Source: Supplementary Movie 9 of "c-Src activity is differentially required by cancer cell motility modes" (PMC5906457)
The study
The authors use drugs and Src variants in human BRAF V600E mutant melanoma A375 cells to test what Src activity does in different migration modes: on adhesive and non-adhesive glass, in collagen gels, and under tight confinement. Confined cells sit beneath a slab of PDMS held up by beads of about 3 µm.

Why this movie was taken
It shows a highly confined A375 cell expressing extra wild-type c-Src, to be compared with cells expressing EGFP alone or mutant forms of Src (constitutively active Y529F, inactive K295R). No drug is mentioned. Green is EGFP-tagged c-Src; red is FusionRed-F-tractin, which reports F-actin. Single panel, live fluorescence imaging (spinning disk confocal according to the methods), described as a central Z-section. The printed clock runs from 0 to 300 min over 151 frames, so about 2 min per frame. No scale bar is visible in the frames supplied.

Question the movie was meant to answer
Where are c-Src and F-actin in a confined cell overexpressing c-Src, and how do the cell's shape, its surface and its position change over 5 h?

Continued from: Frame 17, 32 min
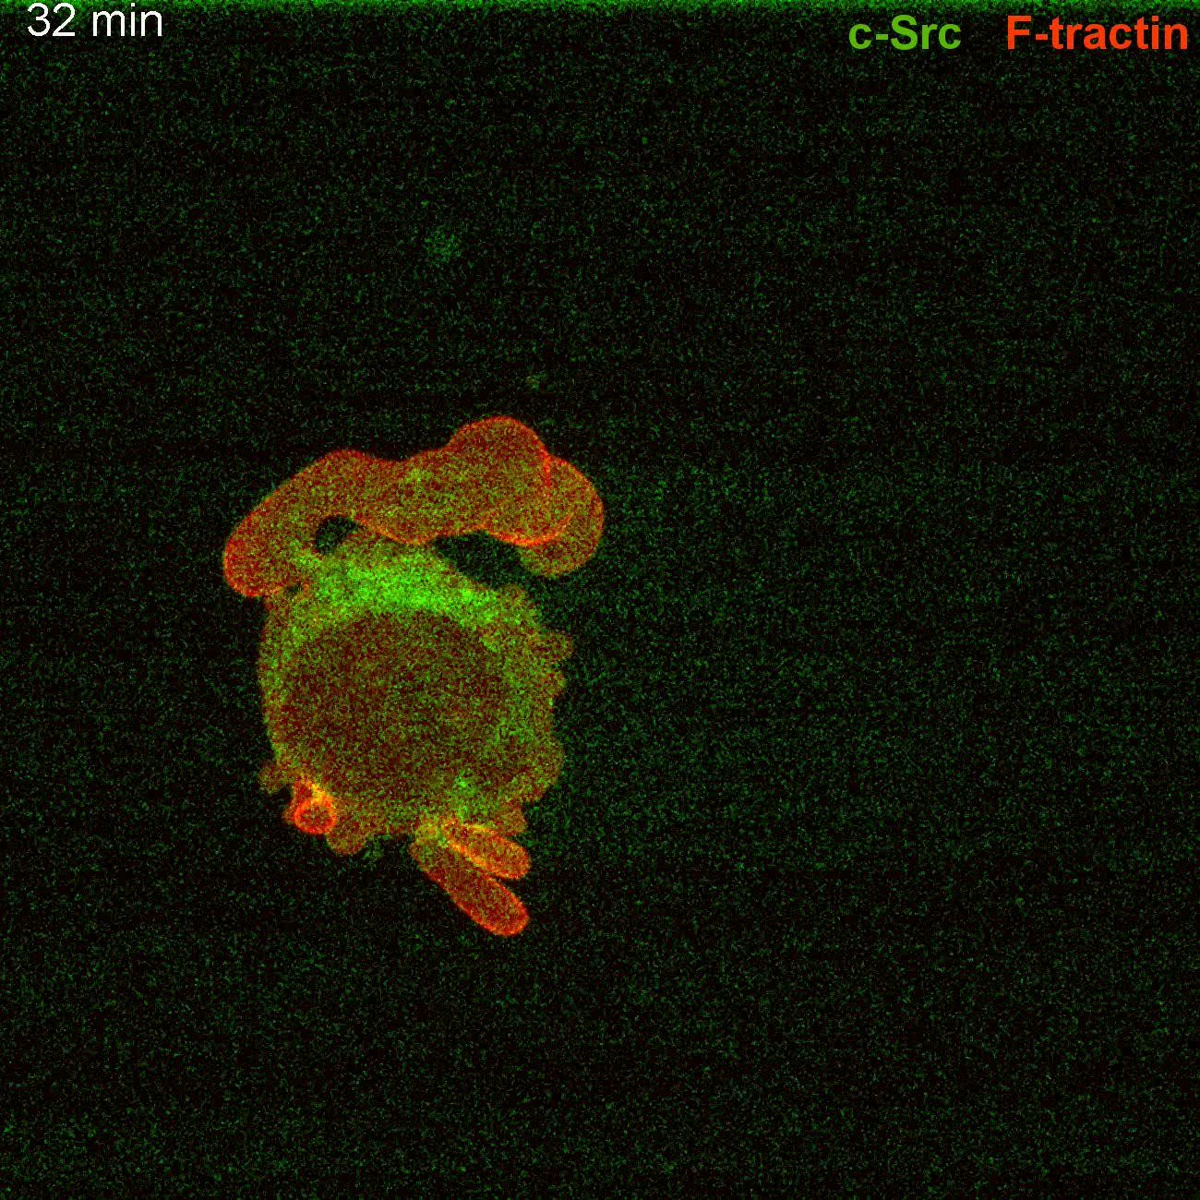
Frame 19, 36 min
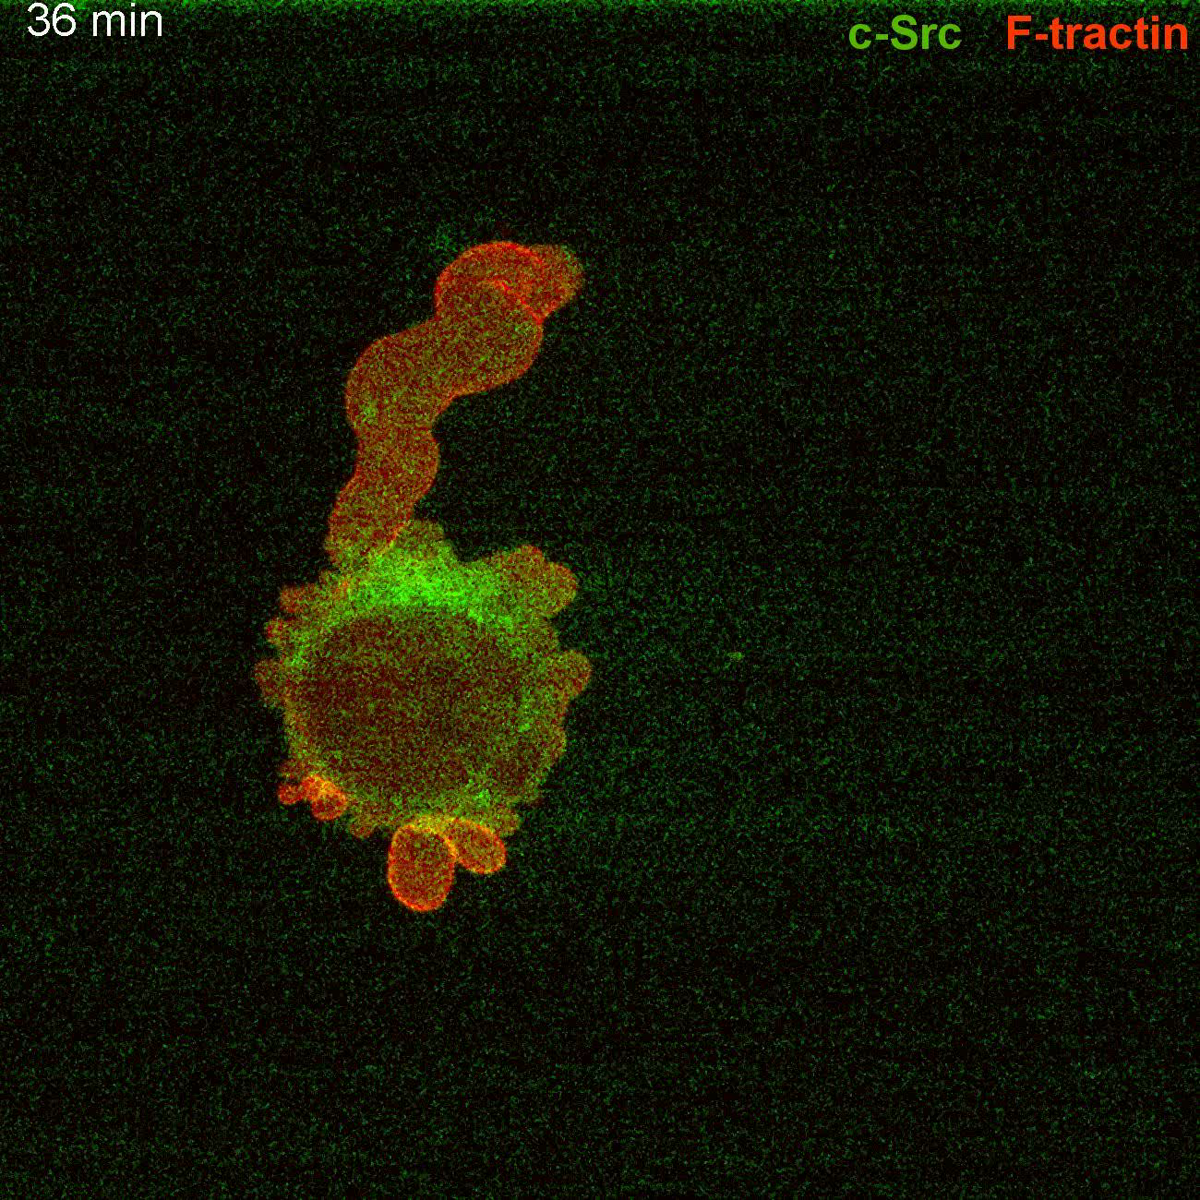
The cell straightens its large protrusion without pulling itself forward. By 34 min the base has swollen against the c-Src-rich side, with a thin, curved process beyond it. By 36 min the base is a neck about half as wide as at 32 min and the outer lobes are wider, as if cortical contraction had squeezed cytoplasm outward, though some may have returned to the body. The F-actin-dense tip again carries a faint-rimmed lobe beyond an arc, fitting renewed budding. The nucleus barely shifts, so length alone provides no traction. The neck itself is no obstacle in principle: in other confined A375 cells, leader blebs also join the round body through a thin neck (PMC4522647).

Small blebs return around the body, including a larger lobed one at the opposite shoulder. The big protrusion therefore no longer relieves body pressure enough to suppress them, perhaps because its neck has narrowed.

On the far side, the refilled sausage shortens into a rounder lobe. c-Src stays perinuclear, but its overlap with F-actin now extends along the rims of both small lobes there, so my reading of it as a neck-specific marker looks too narrow. Plasma-membrane c-Src on crowded, shrunken surface could explain it.

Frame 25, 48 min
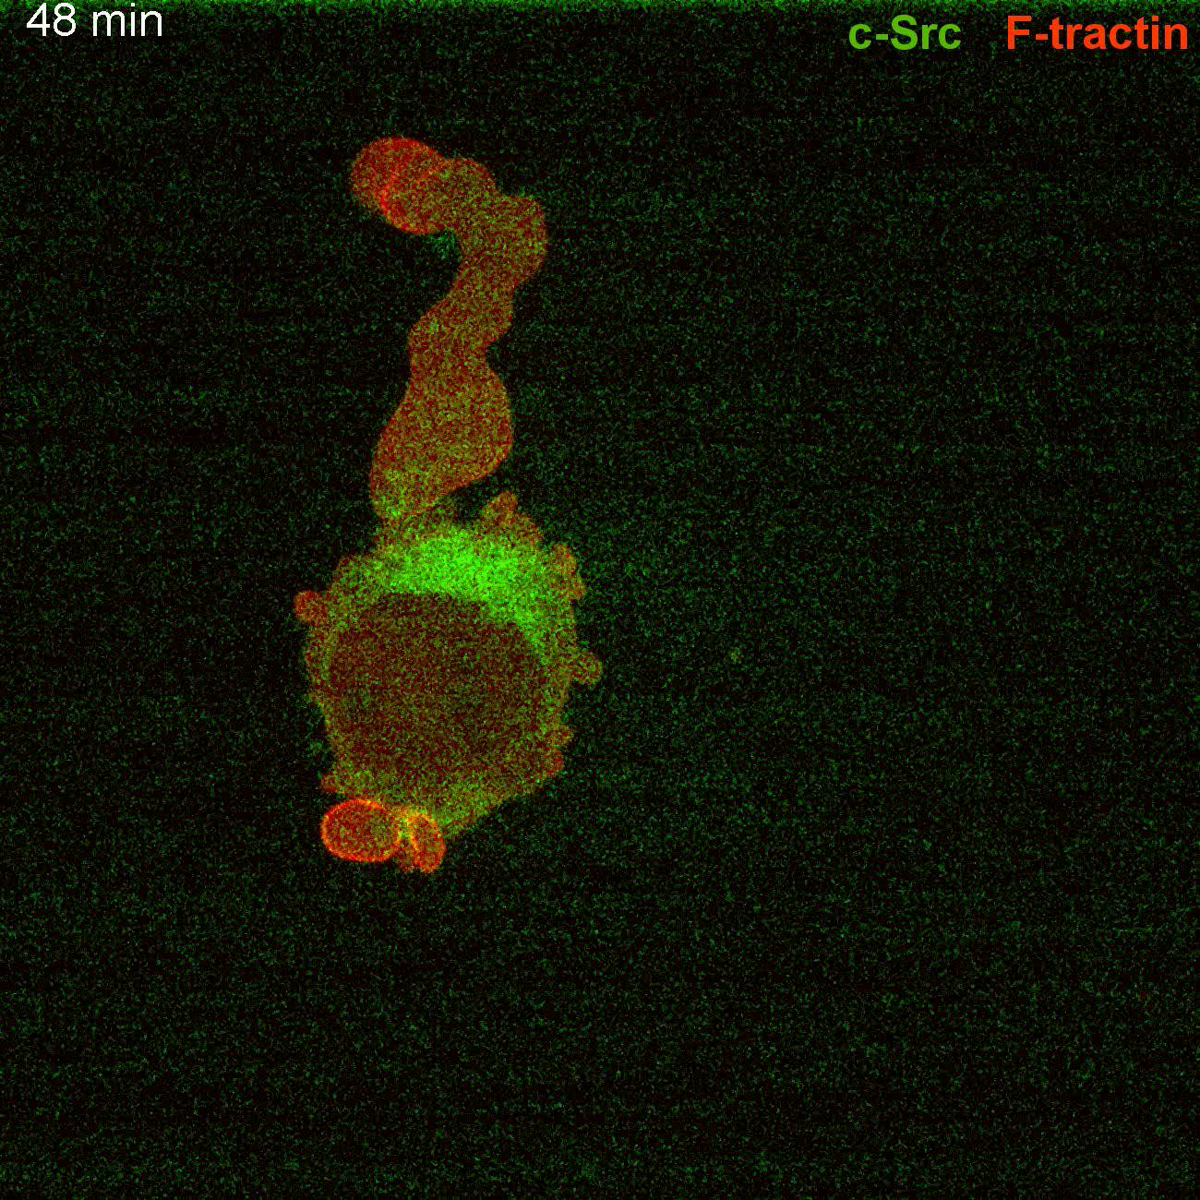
The cell keeps its large protrusion as a long-lived tube, remodelling it from within rather than retracting it. It is longest and slimmest at 42 min, and its swellings change position along the shaft, as expected if uneven cortical contraction pushes cytoplasm back and forth. The tip turns over fastest: it bends to one side and then the other, shrinks by 46 min to a small F-actin-dense lobe, and by 48 min has widened again into lobes crossed by an F-actin arc. That fits collapse followed by renewed budding.

The shaft's F-actin rim is fainter by 48 min while the opposite lobes stay bright, so its cortex may be thinning, although F-tractin is also bleaching across the whole cell. The nucleus shifts only about a tenth of its width toward the protrusion. The tube now has much of a leader bleb's outline, large, necked and free of the nucleus, but it is not yet carrying the cell, and the body still blebs.

Those small blebs are mostly smaller by 48 min. Opposite, one lobe briefly lengthens, then rounds up. c-Src stays perinuclear, with F-actin overlap at the small folded lobe.

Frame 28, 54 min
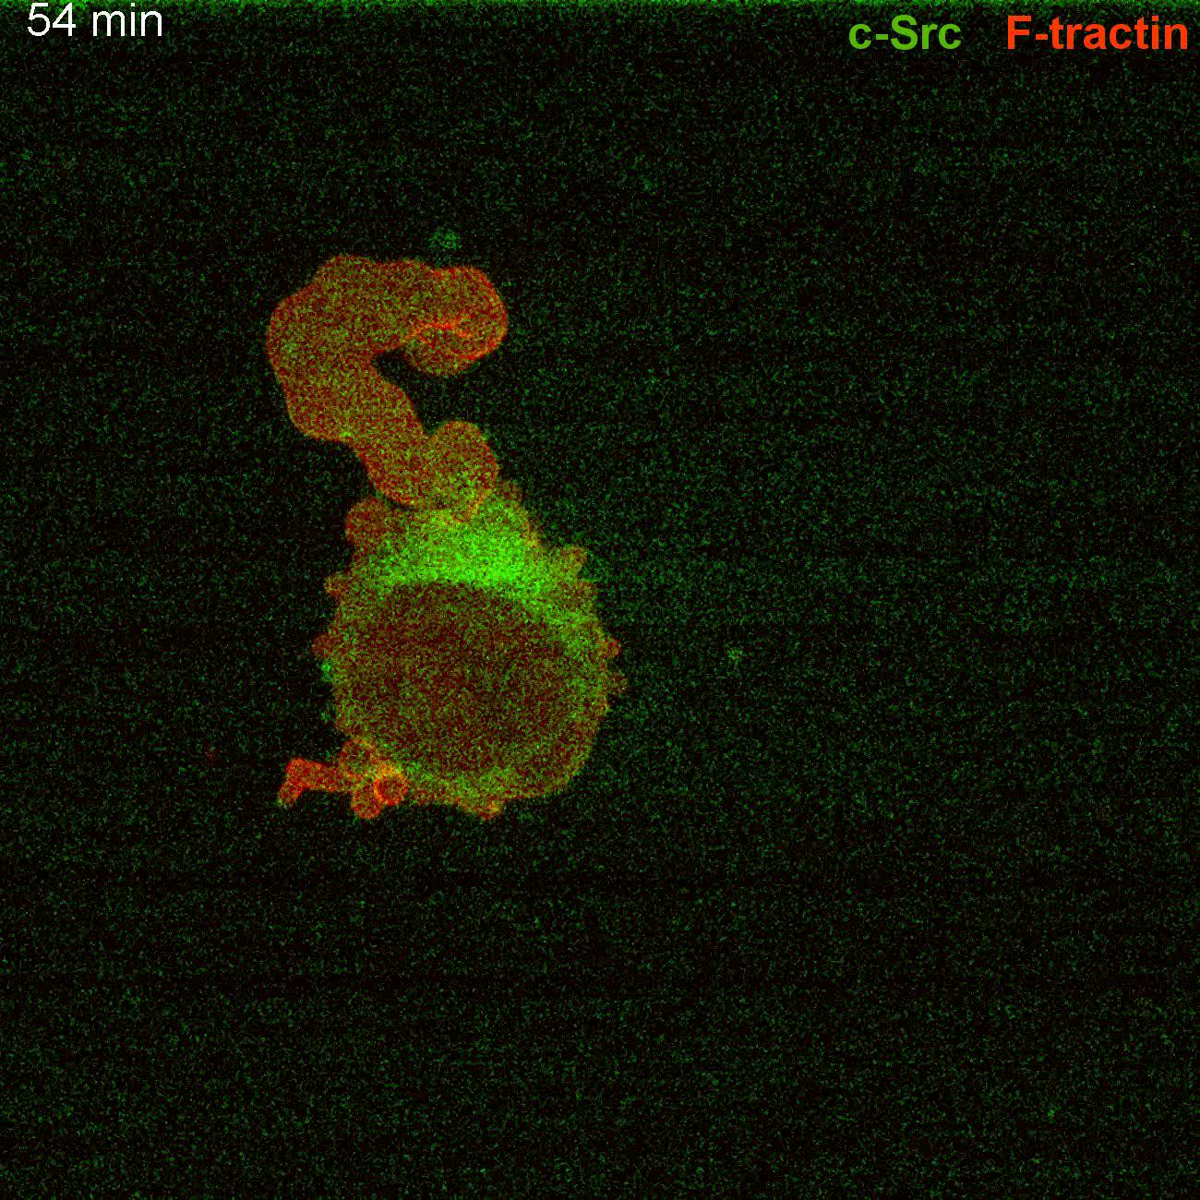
The cell folds its long protrusion back toward the body without emptying it. At 50 min the shaft is still extended and its tip forks; by 52 min it has shortened into a broad, bent lobe, and by 54 min it arches to the other side with its tip curled inward. Because the folded tube is wider, most of its cytoplasm has probably stayed inside. Uneven cortical contraction on a poorly anchored tube could bend it this way. F-actin can still be traced around the shaft, so the thinning I suggested at 48 min has not become cortex loss.

At the base, a rounded lobe bulges out by 54 min and the c-Src-rich cytoplasm tapers toward it. This may mark a widening neck, but the nucleus shifts only slightly and mostly sideways, so it is not leader-bleb travel.

The round lobe on the opposite side survives to 52 min, then collapses by 54 min into a thin, F-actin-dense process, repeating the collapse seen at 30 min. c-Src otherwise stays perinuclear.

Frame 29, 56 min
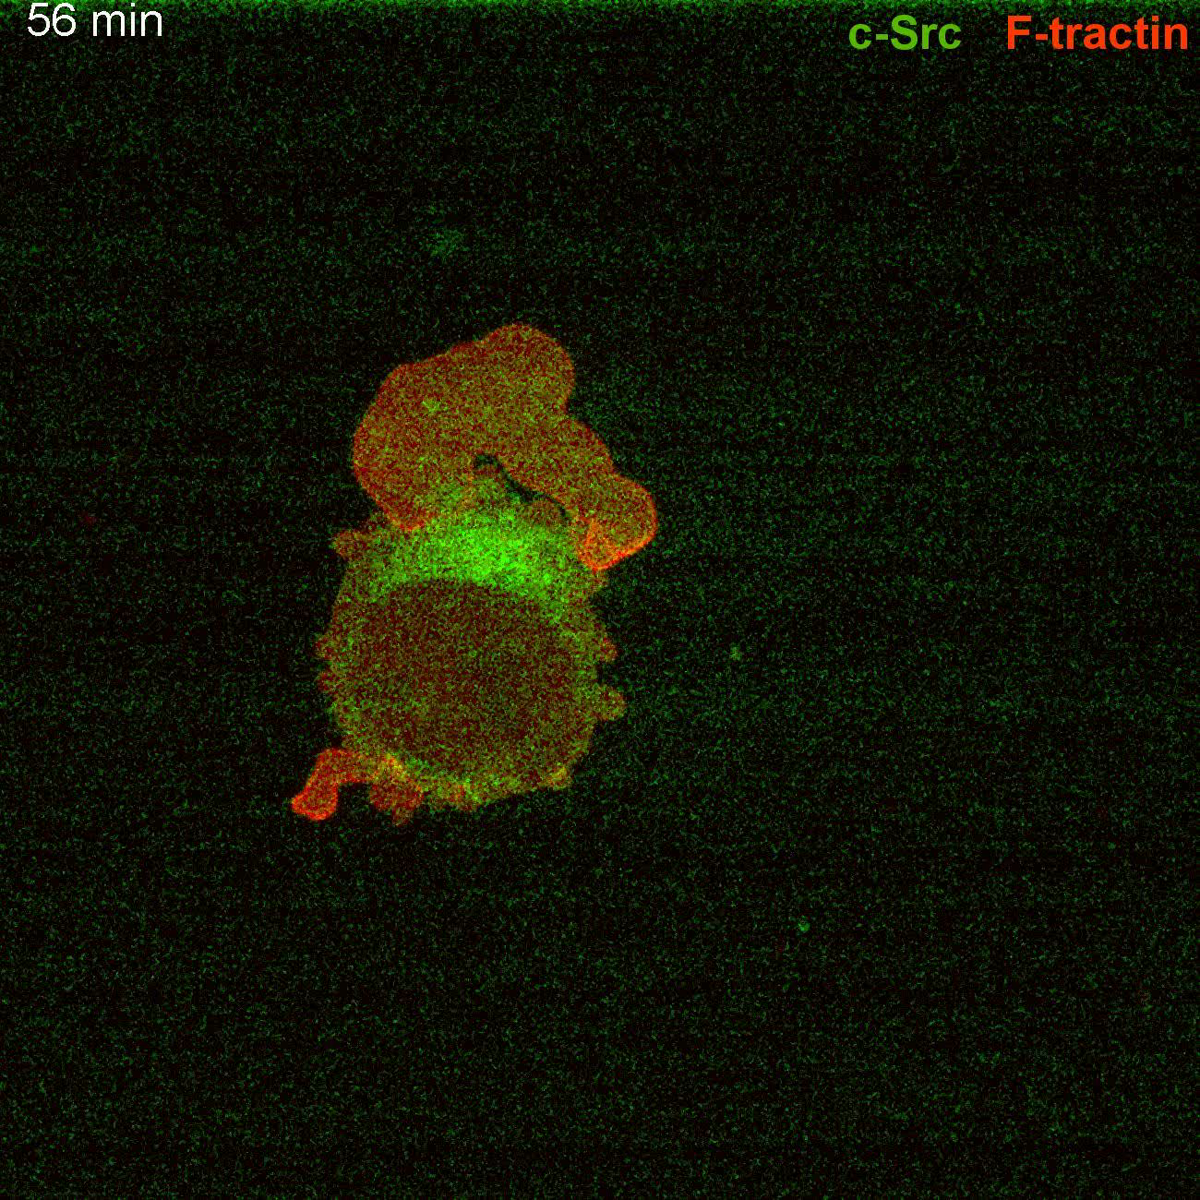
The cell draws its long tube down onto the c-Src-rich side of the body, again without emptying it. In 2 min the arched shaft becomes a short, broad lobe, while its tip swings across to the other shoulder. The lobe's area looks similar, so under a fixed ceiling most of the cytoplasm has probably stayed inside and been redistributed by cortical contraction. The tip's folded end remains F-actin-dense, which fits a contracting cortex rather than a fresh bleb front.

The rounded lobe at the base is no longer distinct, and the tube now meets the body over a wider zone. The neck may have opened, as I suggested at 54 min, but the tube could simply be pressed against the body; an F-actin-rich edge remains on one side of the junction. The nucleus stays put, so there is still no leader-bleb travel.

Opposite, the collapsed process bends and its end rounds slightly, perhaps starting to refill. c-Src remains perinuclear, without clear enrichment in the broadened lobe.

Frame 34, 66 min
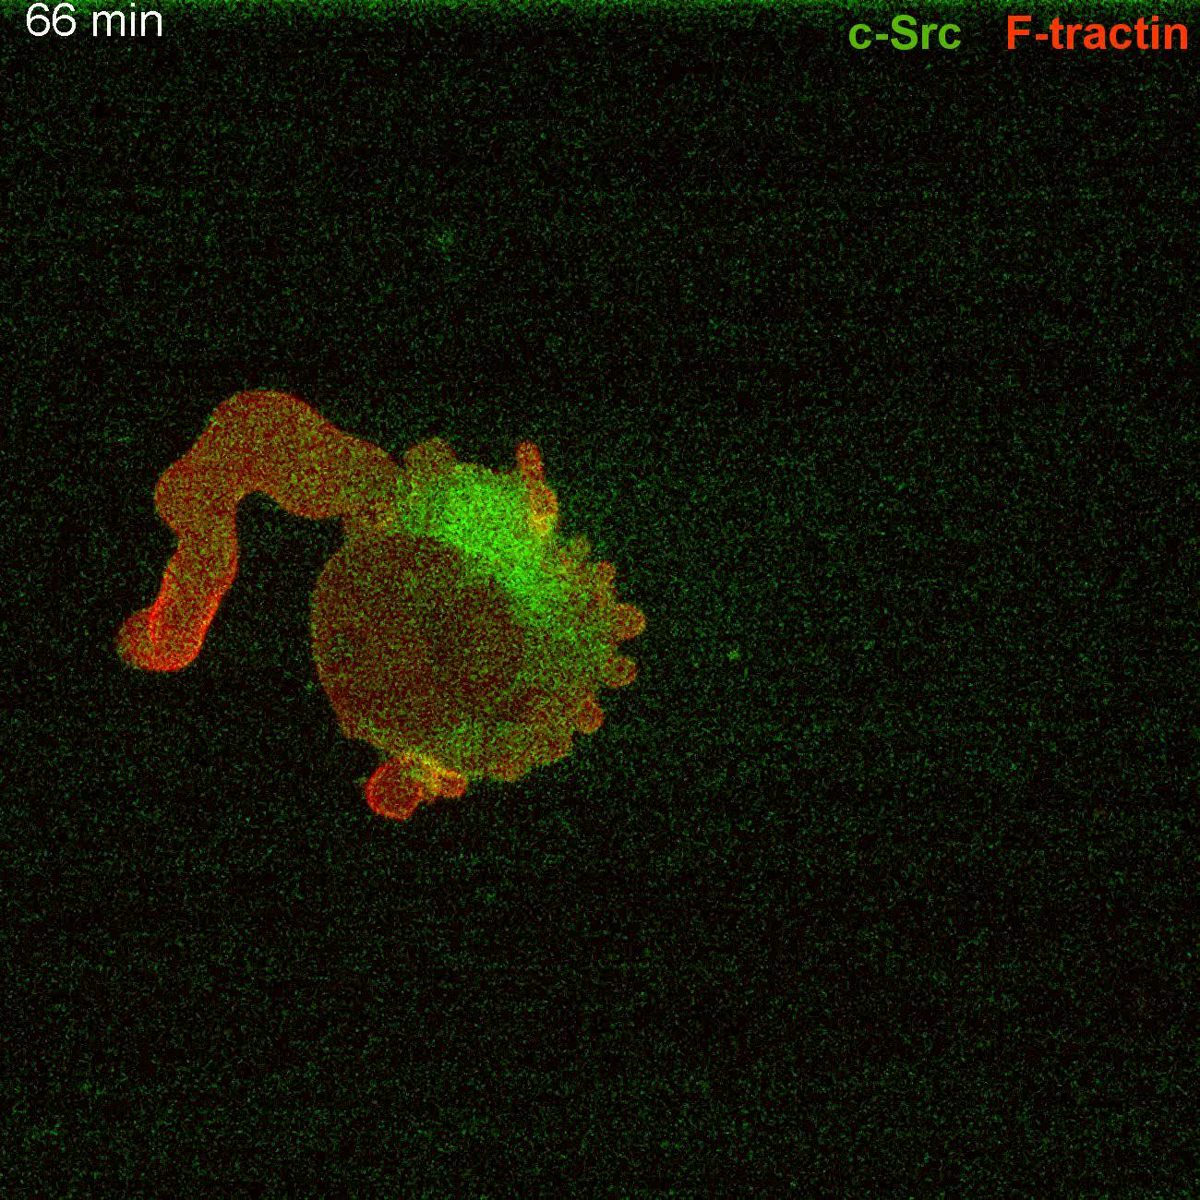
The cell finally empties its long-lived tube and replaces it with a new outlet. By 60 min the tube has compacted into one broad lobe, its F-actin-dense tip no longer distinct. At 62 min, the lobe is rounder and pinched at its base, while a slender, faint-tipped process has erupted from the other shoulder. By 64 min the old lobe has collapsed to a thin F-actin-rich remnant and the new process has a swollen base, so cytoplasm was probably rerouted through the body, although 2-min sampling misses the transfer. By 66 min the newcomer is broader and bent, with a folded, F-actin-dense tip that suggests its cortex has already rebuilt.

The nucleus shifts about a fifth of its width toward the new base, and the c-Src-rich cap rotates away. Small blebs disappear from the cell edge beside the nucleus but persist opposite. This is internal polarisation; the body outline barely advances.

c-Src overlaps F-actin at the old tube's remnant too, favouring crowded, shrunken membrane.

